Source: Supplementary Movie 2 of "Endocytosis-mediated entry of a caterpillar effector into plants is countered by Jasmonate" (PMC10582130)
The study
HARP1 is a protein from the oral secretions of cotton bollworm (Helicoverpa armigera) caterpillars, known from earlier work to suppress jasmonate defence responses in plants. The authors apply purified fluorescent HARP1 to wounded leaves and use live imaging to ask whether and how it gets into plant cells.

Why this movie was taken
It follows HARP1 together with a tracer of endocytosis. Wounded Arabidopsis leaves were incubated with Venus-HARP1 (V-HARP1; Venus is a yellow fluorescent protein, shown in green). The dye FM4-64 (red) labels plasma membrane and traces internalized endosomes; green and red overlap appears yellow. Genotype is not stated for this movie, but is presumably wild type (Col-0). Single merged confocal panel; the methods describe time series at one fixed focal layer, in regions 100-600 µm from the wound. The file has 12 frames; the printed clock (bottom left) runs from 0 to 5 s. Scale bar 5 µm.

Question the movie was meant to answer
Where is the V-HARP1 signal relative to the FM4-64 signal, and does either change position over time?

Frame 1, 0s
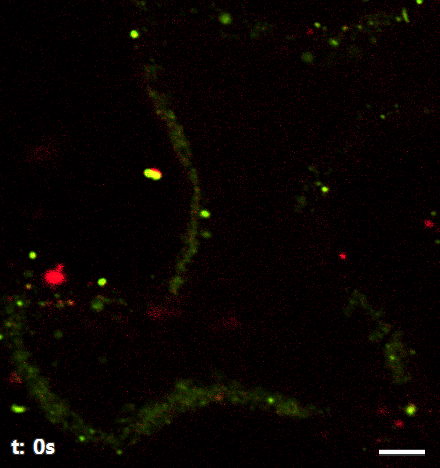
These are living leaf epidermal cells, probably pavement cells given their curved borders, near a wound that let HARP1 into the tissue. Plant cells continually pinch off plasma membrane as endocytic vesicles, which fuse into early endosomes and are then recycled or sent to the vacuole. FM4-64 inserts into the outer membrane leaflet and enters only with internalized membrane. Venus-HARP1 was supplied from outside, so finding it in moving, dye-bearing compartments would support uptake by endocytosis.

At the start, HARP1 lies in faint, broken bands along the cell borders with only weak FM4-64. At this resolution the bands could be wall, plasma membrane or thin peripheral cytoplasm. HARP1 is also concentrated in many puncta, several close to these borders. One body about 2 µm long, set away from the nearest border, carries strong signal from both markers and is the best candidate for an endocytic compartment holding HARP1. It is large for a single endosome, so it may be a cluster, and its FM4-64 is slightly offset, perhaps because it moved between channel scans. Other puncta are dominated by HARP1, and a few bodies show FM4-64 alone, so overlap is partial. One frame cannot show movement or prove that the body is inside a cell.

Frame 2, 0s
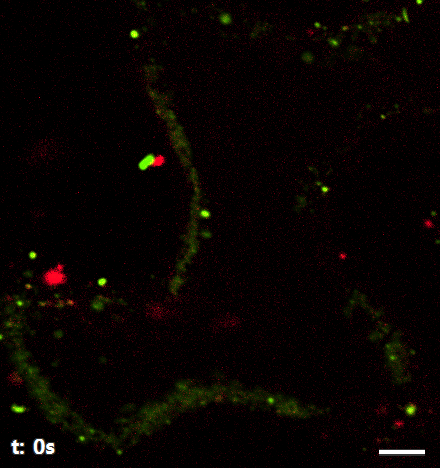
The compartment carrying HARP1 and FM4-64 is mobile. It shifts about 1.4 µm and turns in one step of roughly half a second, or about 3 µm/s. The cell borders and the other puncta, including those beside the adjacent border, hold still, so this is not tissue drift. That speed lies within the 2.5-10 µm/s reported as maximal for actin-dependent mitochondria in several plant cells, including Arabidopsis root hairs (PMC7935954), but a single step cannot exclude free tumbling in fluid such as the vacuole.

The two markers have also come apart: HARP1 fills a short rod while FM4-64 forms a rounder body beside it, their centres about 1.2 µm apart with only a thin zone of overlap. Still puncta that carry both signals keep them within about 0.2 µm of each other, so the offset belongs to the moving body and is not a general misalignment. One fast compartment caught at different moments, if the two channels were scanned in turn, would look like this, as would two neighbouring bodies travelling together. Both signals made a step of similar length, which fits one compartment or a linked pair. The separation by itself is not evidence that HARP1 and dye occupy different bodies.

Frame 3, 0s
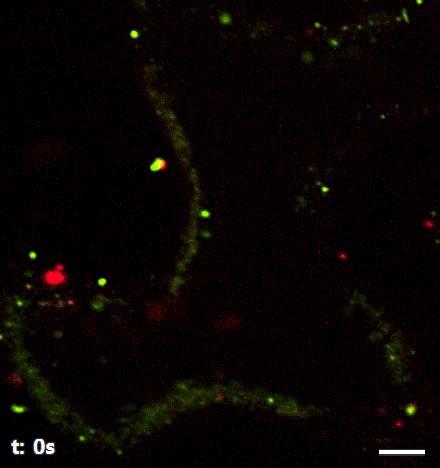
The HARP1 and FM4-64 signals have come back together, so the separation seen a moment ago was temporary. HARP1 has moved about 1.2 µm toward the neighbouring cell border, whereas FM4-64 has moved only about 0.5 µm, and roughly half of the HARP1 body now overlaps the dye. HARP1 now lies about 0.4 µm from where FM4-64 was in the previous frame. That is expected if one compartment carries both markers and the dye is recorded slightly after HARP1, so that the dye showed where the body was already heading. Two linked bodies changing their relative position remain possible, since FM4-64 still looks rounder than HARP1 and protrudes on the side nearer the border.

The borders and the HARP1 puncta beside them stay in place, so the movement belongs to this compartment. Having first moved along the border, it now turns toward it and then slows. Intermittent actin-myosin transport, streaming or drifting in fluid would all allow this, and neither entry from the membrane nor fusion is visible.

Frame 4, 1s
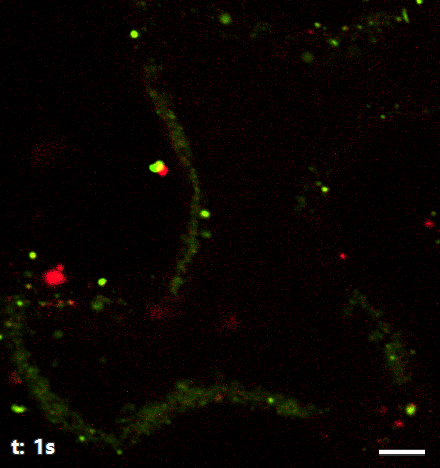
The compartment carrying HARP1 and FM4-64 has nearly stopped travelling and is turning in place. HARP1's overall position shifts only about 0.2 µm while its long axis swings by roughly 20° and its two lobes become more evident; a faint waist was already present at the start, so a two-part body is probably its lasting form. FM4-64 shifts about 0.5-0.6 µm, mostly along the neighbouring border, and now bulges from one side, overlapping mainly one HARP1 lobe. A pause after a run is common for actin-myosin cargo in other plant cells, but a loosely held body wobbling in fluid would look similar.

The markers have partly separated again. HARP1's small net step does not rule out a delay between channels: the body could already be moving again by the time the dye is recorded, and the dye's own larger shift would fit that. FM4-64 also keeps a rounder outline than HARP1, which would suit attached vesicles or domains with unequal dye, but the offset alone cannot decide. Borders and other puncta stay put, and no fission or fusion is resolved.

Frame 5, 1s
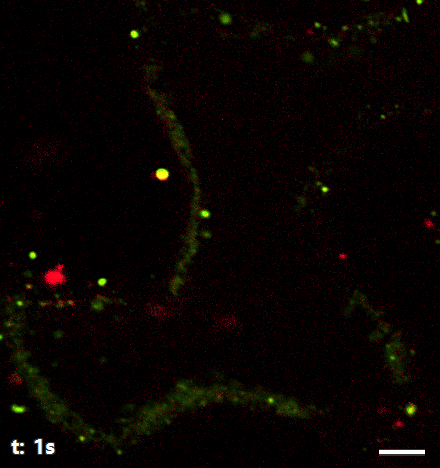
The compartment moves again, and HARP1 and FM4-64 now overlap across most of one round body about 1.3 µm across. HARP1 shifts about 1 µm and FM4-64 about 0.7 µm, roughly parallel to the neighbouring border, while the borders and HARP1 puncta beside them stay still. HARP1 has stepped to within about 0.5 µm of the place where the dye lay in the previous frame, as it did late in the first second. This repeated order, dye first and HARP1 following, is what one shared moving compartment gives when its dye is recorded slightly later than its HARP1, and it argues against bodies passing by chance.

HARP1's two lobes are no longer visible. The body has probably turned so that its parts line up along the viewing axis, although a flexible compartment rounding up, or fusion, could look the same. A faint FM4-64 fringe remains on the side away from the border, so overlap is not perfect, and the signal is too saturated to tell membrane from lumen. The stop-and-go pace still allows actin-myosin transport or streaming, without excluding tumbling in fluid.

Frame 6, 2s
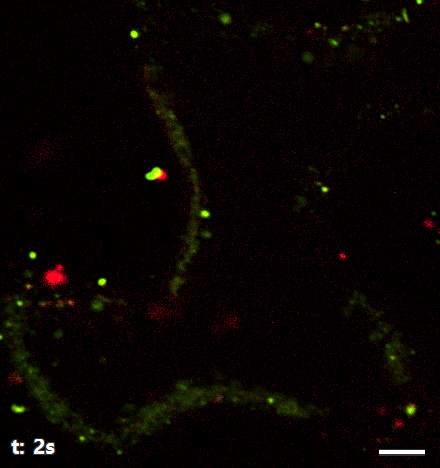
The compartment opens out again into a two-lobed HARP1 body, with FM4-64 overlapping mainly the lobe nearer the cell border and extending beyond it. The near-complete overlap a moment ago was therefore brief, and lasting fusion into one round compartment now looks unlikely. A two-part body seen end-on and then turned sideways explains it more simply, though a flexible compartment changing shape could too.

HARP1's centre shifts roughly 0.9 µm away from the border, while FM4-64 moves only about 0.2-0.4 µm. This could be pivoting about a dye-rich part. It could equally be one body that swung away and had started back by the time the dye was recorded, so the pivot is not established. FM4-64 again forms a rounder spot on one lobe of a longer HARP1 body, which gives some support to linked vesicles or domains with unequal dye. The reversal of direction weakens the case for a sustained actin-myosin run and suits loose tethering or tumbling in fluid. Borders and the HARP1 puncta beside them remain still.

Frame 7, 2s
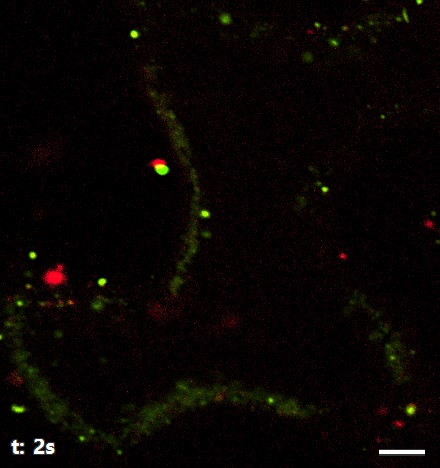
The compartment travels and reverses again: both markers shift about 1 µm, HARP1 back toward the cell border and FM4-64 roughly parallel to it. FM4-64 swaps from the side of HARP1 nearer the border to a position along and slightly away from it. HARP1 has moved back toward the side where the dye lay in the previous frame, so that earlier offset probably showed the direction in which the shared body was already heading.

HARP1 again shows one oval, about 1.5 µm long, instead of two lobes, while overlap shrinks to about a third of it. The change of HARP1 shape is seen within one marker, so delay between channels cannot create it; a two-part body rolling in three dimensions, its lobes now lined up in depth, is the simplest reading. The new offset is less informative. Whether the dye trails or leads HARP1's last step is no test of a delay, because a body that keeps reversing can be caught heading anywhere.

Such rolling and reversal favour loose tethering, streaming or tumbling in fluid over a steady motor-driven run. The border and its HARP1 puncta stay still.

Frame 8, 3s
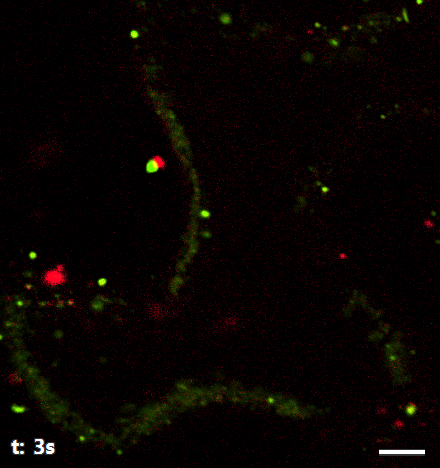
The compartment reverses once more: HARP1 swings roughly 1.1 µm away from the neighbouring cell border while FM4-64 shifts only about 0.2 µm, so the dye now sits on the side of HARP1 facing the border. The line joining the two centres rotates by about 80° while their spacing stays about 0.7-0.8 µm. Linked parts turning about the dye-rich one would give this. So would a single body that jumps by similar amounts between the HARP1 and dye recordings, and the even spacing cannot separate the two.

HARP1 itself is now nearly round, about 1.3-1.5 µm across, which suits a two-part body turned almost end-on. It has moved away from the border, back, and away again, so the compartment is lingering in one small area. That suits loose tethering or tumbling in a confined fluid space better than sustained actin-myosin transport. The border and its HARP1 puncta stay still, and neither fusion nor separation is resolved.

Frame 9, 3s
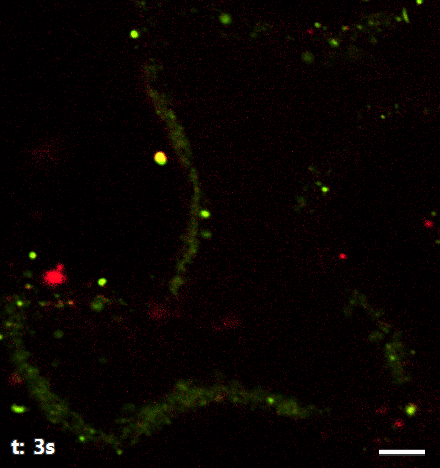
The compartment brings HARP1 and FM4-64 back into strong overlap, as it did near clock 1s, so their separation is reversible and the two still travel together. HARP1 moves about 1.2 µm toward and along the neighbouring border, to within about 0.6 µm of where the dye lay before, while FM4-64 shifts about 0.6 µm, mostly along the border. Their centres, 0.7-0.8 µm apart last frame, now nearly coincide. HARP1 has again stepped toward the dye's previous place, which strengthens the case for one shared body recorded first in HARP1 and then in dye.

The two signals share almost one outline, about 1.4 µm across, with only a thin HARP1 rim on one side. A two-part body turned end-on would produce this, and so would any compartment carrying both markers that happened to move little between the two recordings. Overlap alone cannot show that HARP1 and dye share a membrane or that anything fused. The border, its HARP1 puncta and the large dye-only body stay still, so the motion is local to this compartment.

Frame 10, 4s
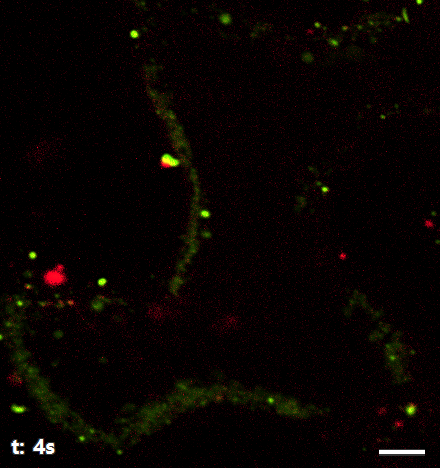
The compartment turns and moves toward the neighbouring cell border, opening from one rounded body into a two-lobed HARP1 shape about 2 µm long. HARP1 and FM4-64 both advance roughly 1 µm, so they still travel together. FM4-64 overlaps mainly the lobe farther from the border and protrudes along one side, whereas at about clock 2s it favoured the nearer lobe.

The strong overlap was again brief. Two lobes reappearing after a round stage, within the HARP1 signal alone, are best explained by a lasting two-part body seen alternately end-on and side-on: joined vesicles, one constricted compartment, or possibly a dividing microbe coated with HARP1. FM4-64 is once more a rounder spot on one lobe, which suggests unequal dye, and its move from the near to the far lobe would mean that the body has turned over. Movement between the HARP1 and dye recordings still blurs that comparison.

The leading lobe comes to about 0.3 µm from the border band, but neither docking nor exchange with it is resolved. Because earlier approaches reversed, one step does not establish directed transport. The border and other HARP1 puncta hold still.

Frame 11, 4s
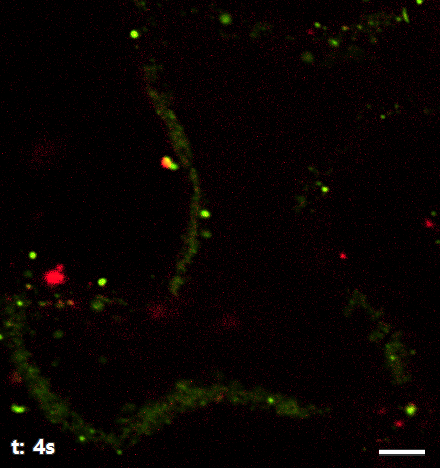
The compartment almost stops travelling and shows its two-part make-up more clearly. HARP1 slides only about 0.3-0.4 µm, mostly along the neighbouring border, while FM4-64 moves about 0.1 µm. The dye is a round spot about 1.2-1.4 µm across that covers the HARP1 lobe farther from the border, whereas the nearer lobe carries HARP1 with almost no dye, and a waist separates them. Because the dye stays in the same place over this step while HARP1 hardly shifts, delay between the two recordings explains the difference less well here than earlier, so this is the best evidence so far for attached vesicles or domains with unequal dye. A quick turn within the frame remains possible.

HARP1 weakens in the whole body, by roughly a fifth, and thins in the waist and the shared lobe, while the dye falls only slightly and other HARP1 puncta keep their brightness. The body has probably tilted or moved partly out of focus when HARP1 was recorded, since loss of HARP1 within half a second seems less likely. The waist stands out partly because the signal is less saturated, and no fission is resolved. The lobe that approached the border has not docked, and the border and its puncta stay still, so a pause in local movement is the safest reading.

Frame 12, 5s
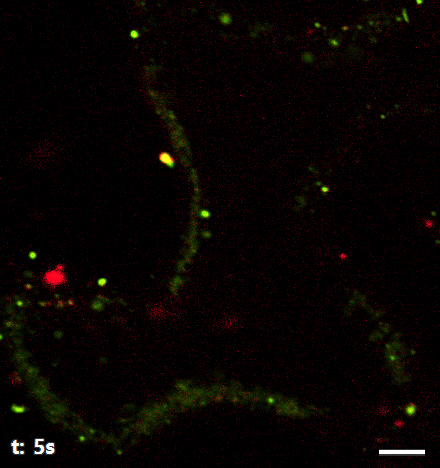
The compartment closes up again, and HARP1 and FM4-64 now share most of one elongated body about 2 µm long. Only the tip that reached toward the cell border still carries HARP1 with little dye. Both signals shift about 0.5 µm, mostly along the border, and HARP1 also draws slightly back from it, so the approach did not lead to docking.

HARP1 is strong again in the shared lobe, supporting brief tilt or defocus over loss of cargo. The waist has vanished, but earlier closures reversed, so turning or flexing is likelier than fusion.

Over these 5 s, HARP1 and FM4-64 moved together in one small area while the border and other HARP1 puncta stayed still. This shared, mobile compartment is consistent with endocytic uptake, probably as a cluster with unequal content. However, entry was not seen, most HARP1 puncta show little dye, and local streaming or loose tethering explains the motion as well as motor transport.

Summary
Plant cells constantly internalise plasma membrane, and FM4-64 taken up with it marks the resulting endosomes. HARP1 was supplied from outside these wounded leaves, so a mobile compartment carrying both would fit endocytic uptake.

At 0 s HARP1 lay in faint bands along cell borders and in many puncta, while one body about 2 µm long carried both markers strongly. That body then moved and turned by up to about 1.4 µm per step, pausing near 1 s and 4 s. HARP1 and FM4-64 separated and rejoined repeatedly. HARP1 tended to step toward the place where the dye had just been seen, so most of the separation is best read as one moving body recorded first in HARP1 and slightly later in dye. HARP1's steps add up to about 10 µm, yet the body ended only about 2 µm from its start, nearer the border, without visible docking. HARP1 alone showed two lobes alternating with a round outline, as expected of a two-part body rolling over. Borders and other HARP1 puncta did not measurably move.

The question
HARP1 and FM4-64 lie together in one compartment, and the two change position together for 5 s. About three-quarters or more of the body is shared late in 1 s, late in 3 s and at 5 s, and nearly as much in the first frame. Overlap is almost lost in the second frame, still within 0 s, and partial in between, including at 2 s, early in 3 s and at 4 s. Elsewhere, most HARP1 puncta and the border bands carry little dye, some bodies carry dye alone, and these hold still.

The movie answers clearly that the signals travel together in this body. It only partly supports endocytosis: it shows one moving example, no internalisation from the membrane, and no proof that the body is inside a cell. The offsets cannot be used to argue for two separate bodies, since small mobile HARP1 bodies in the companion movie show the same dye-ahead displacement.

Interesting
First, the shared body rolls and reverses instead of running. Its spread, about 0.3-0.5 µm²/s over the first steps, is of the order expected for free diffusion of a body this size in watery fluid (about 0.3 µm²/s). Tumbling in a vacuole or in fluid outside the cell would therefore suffice, and no motor is needed; with 12 positions, loose tethering or streaming remains possible. Actin-independent wiggling is also known for mitochondria in Arabidopsis (PMC7935954). The size and waist would also suit a dye-stained microbe or debris coated with HARP1. Confidence is low; simultaneous two-channel z-stacks, latrunculin B, a vacuole marker, a DNA dye and endosome markers such as ARA7 would help.

Second, FM4-64 may be concentrated in one of the two lobes: it stays rounder than HARP1, most clearly near 4 s when the body hardly moved. That could be joined vesicles or domains with unequal content. Confidence is moderate to low until both markers are recorded at the same instant.

Third, most HARP1 puncta are still and poor in dye. They may be protein bound to wall or membrane, or compartments that FM4-64 has not reached. That they differ in behaviour is fairly certain, though 5 s is short; their identity is unknown. Washing, plasmolysis, Venus alone and endocytosis inhibitors would test this.

Fourth, FM4-64 is weak at these borders but strong in a few bodies, including a still one with almost no HARP1. In the companion movie the same dye outlines cell borders strongly, so dye access, focal plane or display settings probably differ here, and plastid autofluorescence may explain some dye-only bodies. Unstained leaves, spectral imaging and a dye time course would control for this.

